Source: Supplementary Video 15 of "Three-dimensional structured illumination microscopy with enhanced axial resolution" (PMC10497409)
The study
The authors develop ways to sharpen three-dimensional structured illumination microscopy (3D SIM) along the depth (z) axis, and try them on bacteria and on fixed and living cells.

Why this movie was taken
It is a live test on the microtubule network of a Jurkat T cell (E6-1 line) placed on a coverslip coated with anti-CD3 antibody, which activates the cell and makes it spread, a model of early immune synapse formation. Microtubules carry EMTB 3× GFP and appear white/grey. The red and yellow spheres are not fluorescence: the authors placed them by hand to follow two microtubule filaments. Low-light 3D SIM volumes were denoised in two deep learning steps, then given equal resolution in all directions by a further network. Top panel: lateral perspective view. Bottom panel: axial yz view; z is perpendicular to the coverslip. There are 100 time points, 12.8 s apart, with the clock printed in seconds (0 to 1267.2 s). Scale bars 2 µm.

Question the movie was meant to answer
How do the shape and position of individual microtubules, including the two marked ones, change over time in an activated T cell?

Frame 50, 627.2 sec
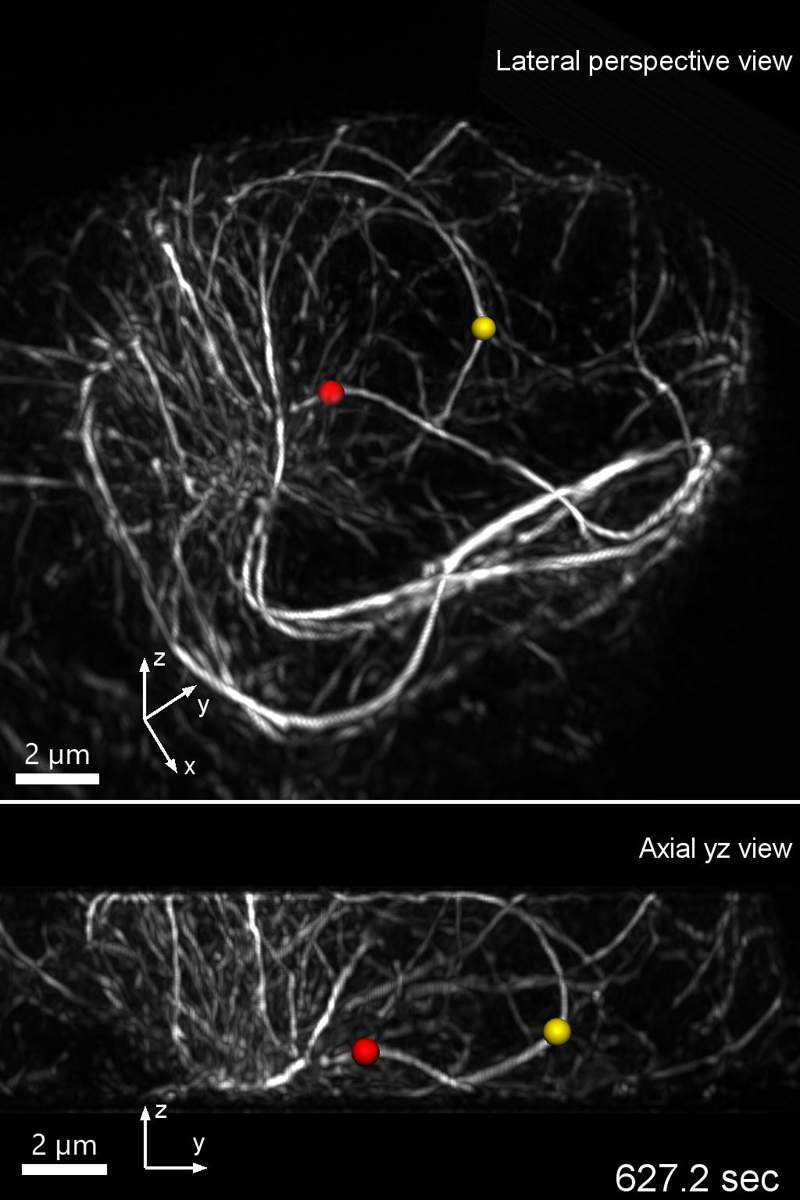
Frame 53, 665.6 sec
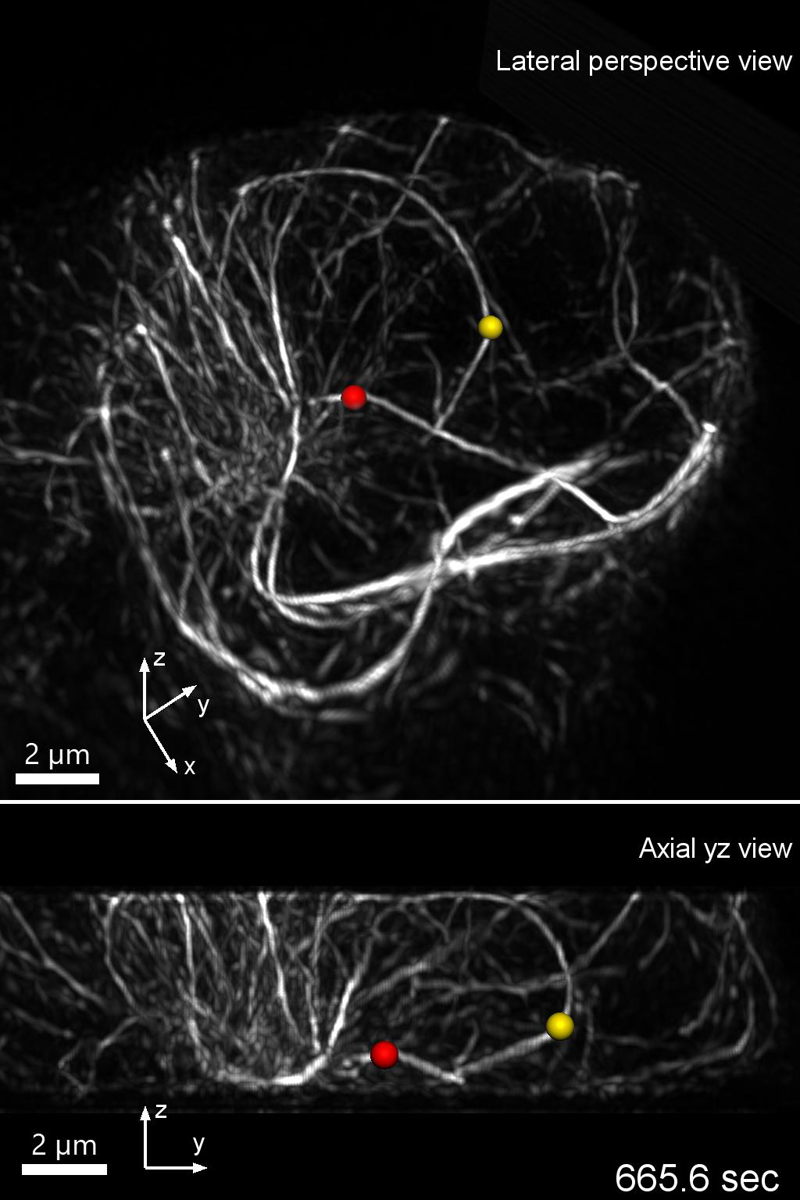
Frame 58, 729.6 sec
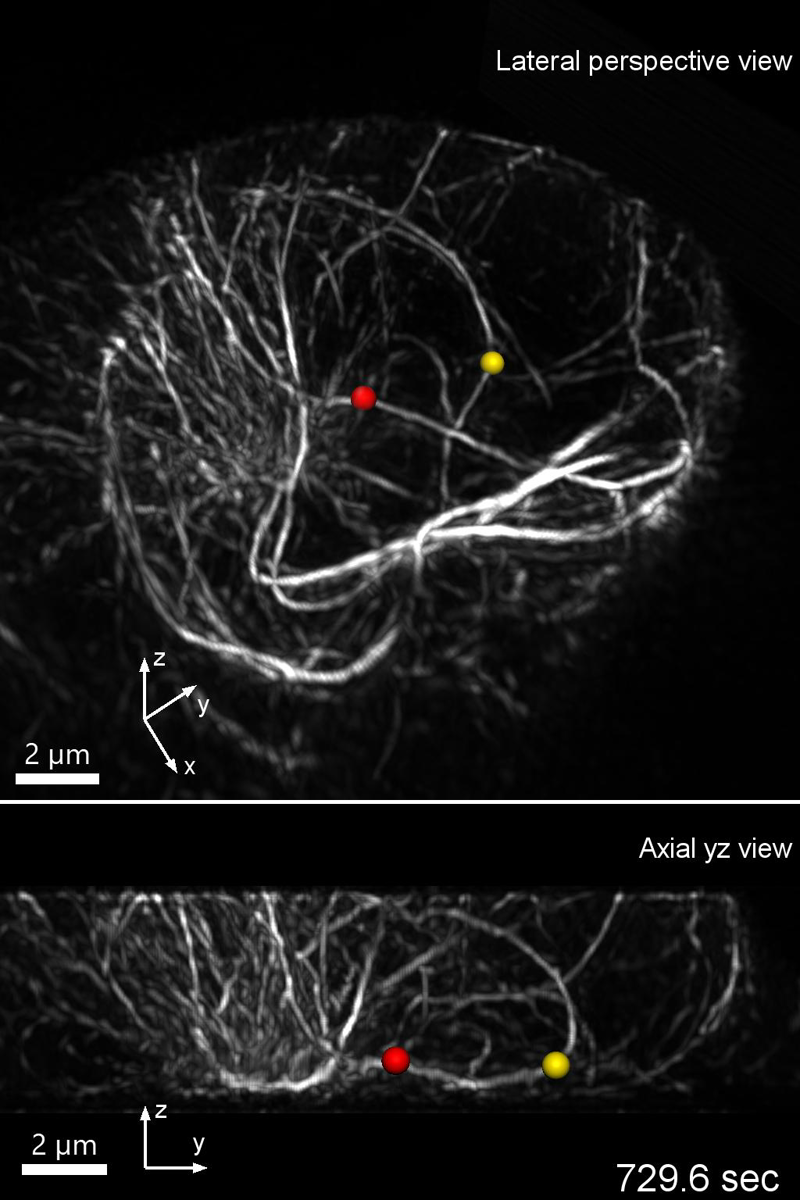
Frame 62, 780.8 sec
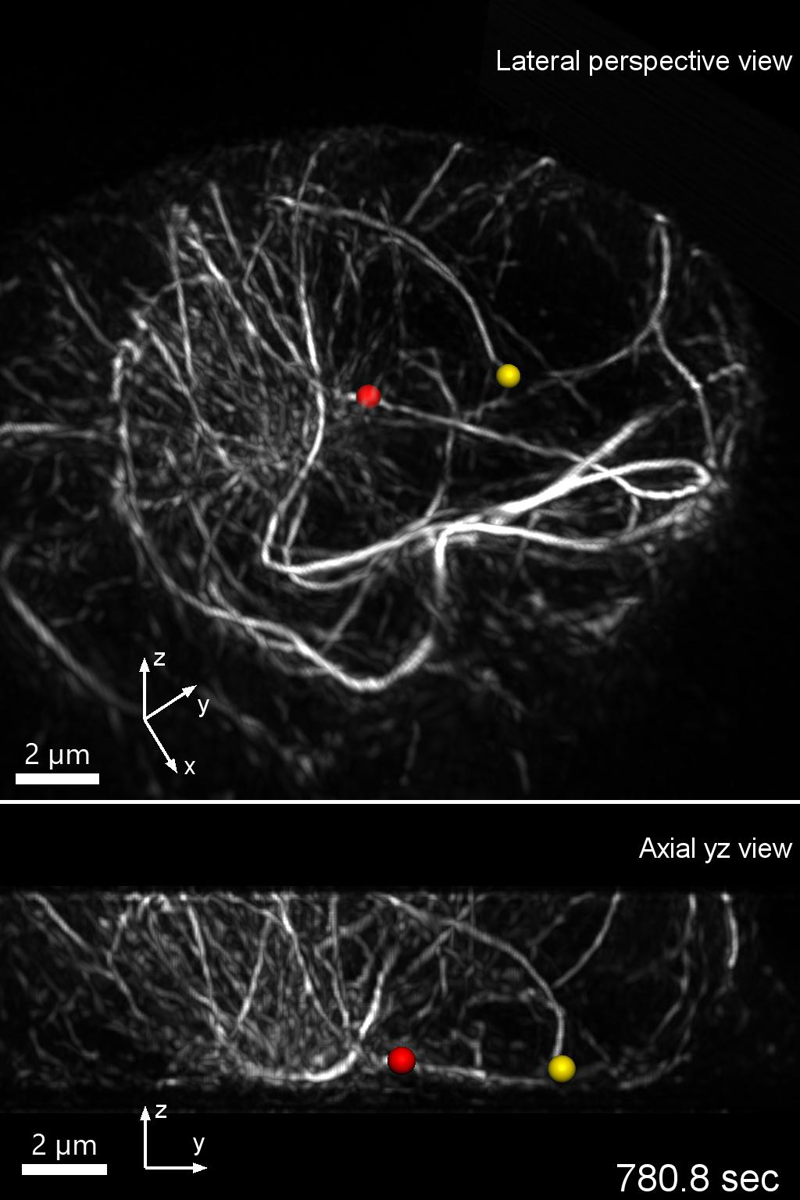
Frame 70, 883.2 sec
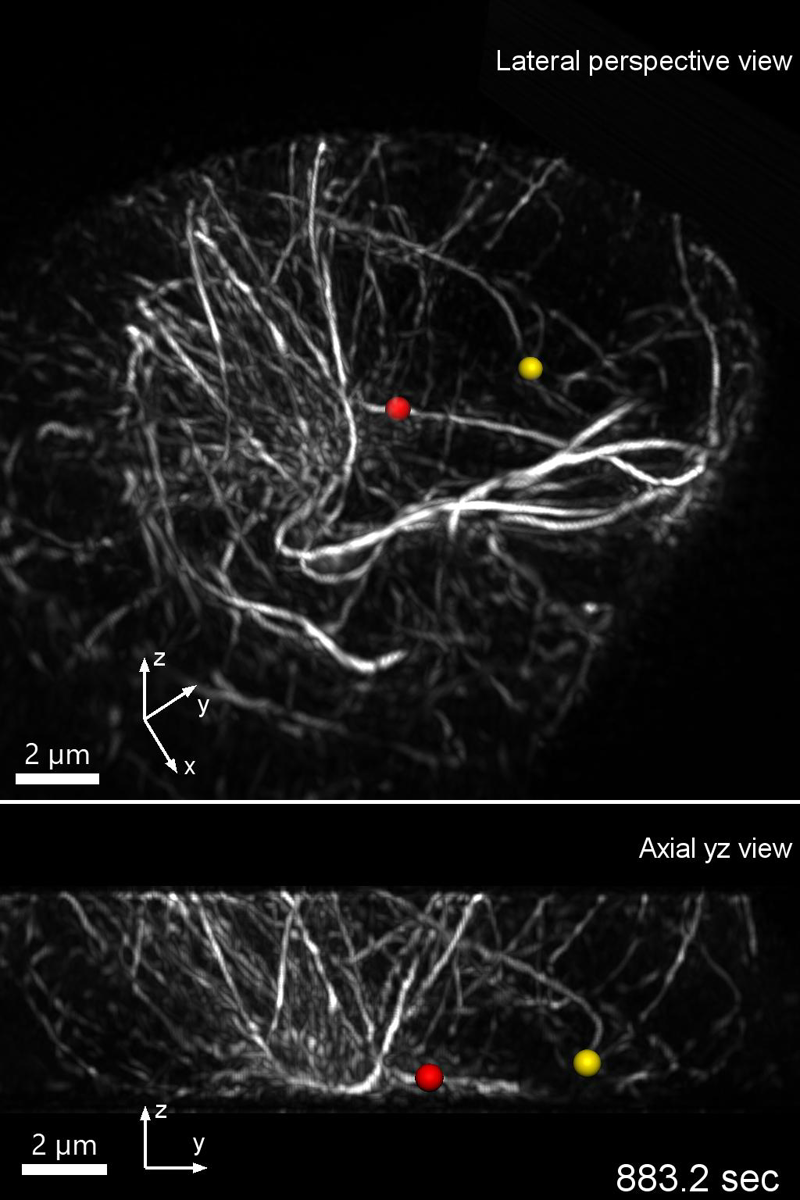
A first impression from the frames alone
Outer bundle loses its bright signal at a bend, regains continuity in register, then separates lastingly. Frames: the limb is continuous at 57, gapped at 58-60, has both ends turned toward each other at 62, is continuous at 63, thins at 66, is gapped at 68, and has a short flattened free end at 70. Established: a stiff polymer that is fully cut should spring straight. Inference: during the first gap the arc kept its bend, so load-bearing links probably persisted. That points to partial severing followed by repair or regrowth, sliding of bundle members past each other, or local loss of the EMTB reporter rather than of tubulin. Only the second gap is followed by shape relaxation, so the two gaps may differ mechanically.

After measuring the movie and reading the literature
First microtubule "break" is probably edge-of-volume clipping
In one T cell a thick microtubule bundle seems to break, heal and break again; the first break is probably the bundle arching out of the top of the 4 µm deep imaged volume, while the cause of the second, lasting break cannot be told.

The tests that would settle this, raw or deeper volumes and a tubulin label, cannot be run from these files, and one test I could run came out against the simplest form of my reading. What follows concerns one bundle in one cell, with two gaps and one re-closure.

The first reader's description is accurate. The steep limb of the outer bundle is lost at frames 58-61, continuous at 63-65 and gapped from 67. The weakest point on the path falls from 118 to 26-38, recovers to 100-130, then drops to 40 or less. Video 14 shows the same from another angle.

For the first gap, repair is probably not needed. The volume is about 4 µm deep, and many filaments end in cut tips on its upper edge. Fig. 6f at 742 s is frame 59, inside this gap. There, a limb I identify as this one rises to the upper edge, is missing along it and comes back down. A calibration from the authors' sphere markers, with one hand-chosen offset, puts those two points at 120 and 82; the free ends in Video 15 measure 128 and 77. Without the offset the match fails, and two full camera fits were too poorly constrained to help.

Timing supports this only in part. At frame 63, as the bundle rejoins, the whole network drops 10-12 pixels in all four blocks, the largest such step of 99. At frame 66, as it fades, the network rises. But the thresholds were set after looking, and the first gap opened without an upward shift. Across frames 51-69 step and limb signal correlate at 0.46 (p=0.023), falling to 0.22 without frame 63 and 0.08 without 63 and 66. The cumulative position correlates the wrong way, -0.40. So the limb's own movement must do most of the work. I put clipping at about 80% for the first gap.

The second gap I cannot decide. It begins on an upward step, but the network then sits lower than during the first gap, and further downward steps at 88-89 did not return the limb. Clipping of a limb that moved upward is about 50%, true loss about 40%.

Severing, repair, sliding and reporter loss are all untested here. The paper reports buckling, and in another cell one filament that buckles and then appears to depolymerize (Supplementary Fig. 20). Breakage at bends is known (PMC13159159). No independent repeat was found: Video 16 shows no such event in 16 frames viewed. The 'break, repair, break' story should not be taken as biology from this movie.

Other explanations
Partial severing then repair or regrowth, first gap: about 8%. Gap of about 1 µm closes to full brightness within about one to two frames; Fig. 6f edge contact is unexplained by it. Not excluded.
Sliding of bundle members: about 4%. Could restore continuity in register; does not predict the edge contact.
Local EMTB reporter loss: about 2%. No evidence for or against; needs a tubulin label.
Denoising or isotropization dropout: about 6% alone; may also add to fading near the edge. Raw data for these frames are not published in the files seen.
Second gap, real loss (severing, depolymerization or retraction): about 40%. For: no return after downward steps at 88-89, flattened end, shortening. Against: onset on an upward step, and the limb could keep moving out of the top. Dropout or other: about 10%.
Viewing occlusion: rejected, gap seen from two angles.

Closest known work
PMC10497409 (source, opened): Fig. 6f shows the edge crossing; Supplementary Fig. 20 shows buckling then apparent depolymerization of one filament in another cell.
PMC13159159 (opened), nearest for the biology: motor-driven buckling breaks microtubules in vitro, and rare breakage at high curvature is seen in PtK2 cells. Same: loss at a bend. Differs: tubulin label, single microtubules, no bundle rejoining within one or two frames. After this, nothing in the present movie is securely new; a lasting loss of a thick bundle's limb in a T cell would be a new case only if clipping were excluded.
PMC2586653 (opened): Jurkat on stimulatory surface; visible lines are probably not single microtubules; no severing in the passages read.
PMC7611741, PMC7280784 (not opened, abstracts): lattice damage and repair. PMC7817182 (not opened): KIF21B limits microtubule length in T cells.

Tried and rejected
Drift as the sole cause: rejected; the correlation rests on frame 63, and the summed shift does not track limb signal.
Full perspective camera fits: poorly constrained in depth, implausible x values, not used. They placed the gap at y about 105-190 on the top plane, against 221-271 in Fig. 6f, so they did not support the match.
First cyan-sphere detection caught the colour bar; redone.
Searching Video 15's axial panel for the limb: not visible in that slab.
Whole-panel axial shifts replaced by four blocks.
Bleaching and viewing occlusion: rejected.

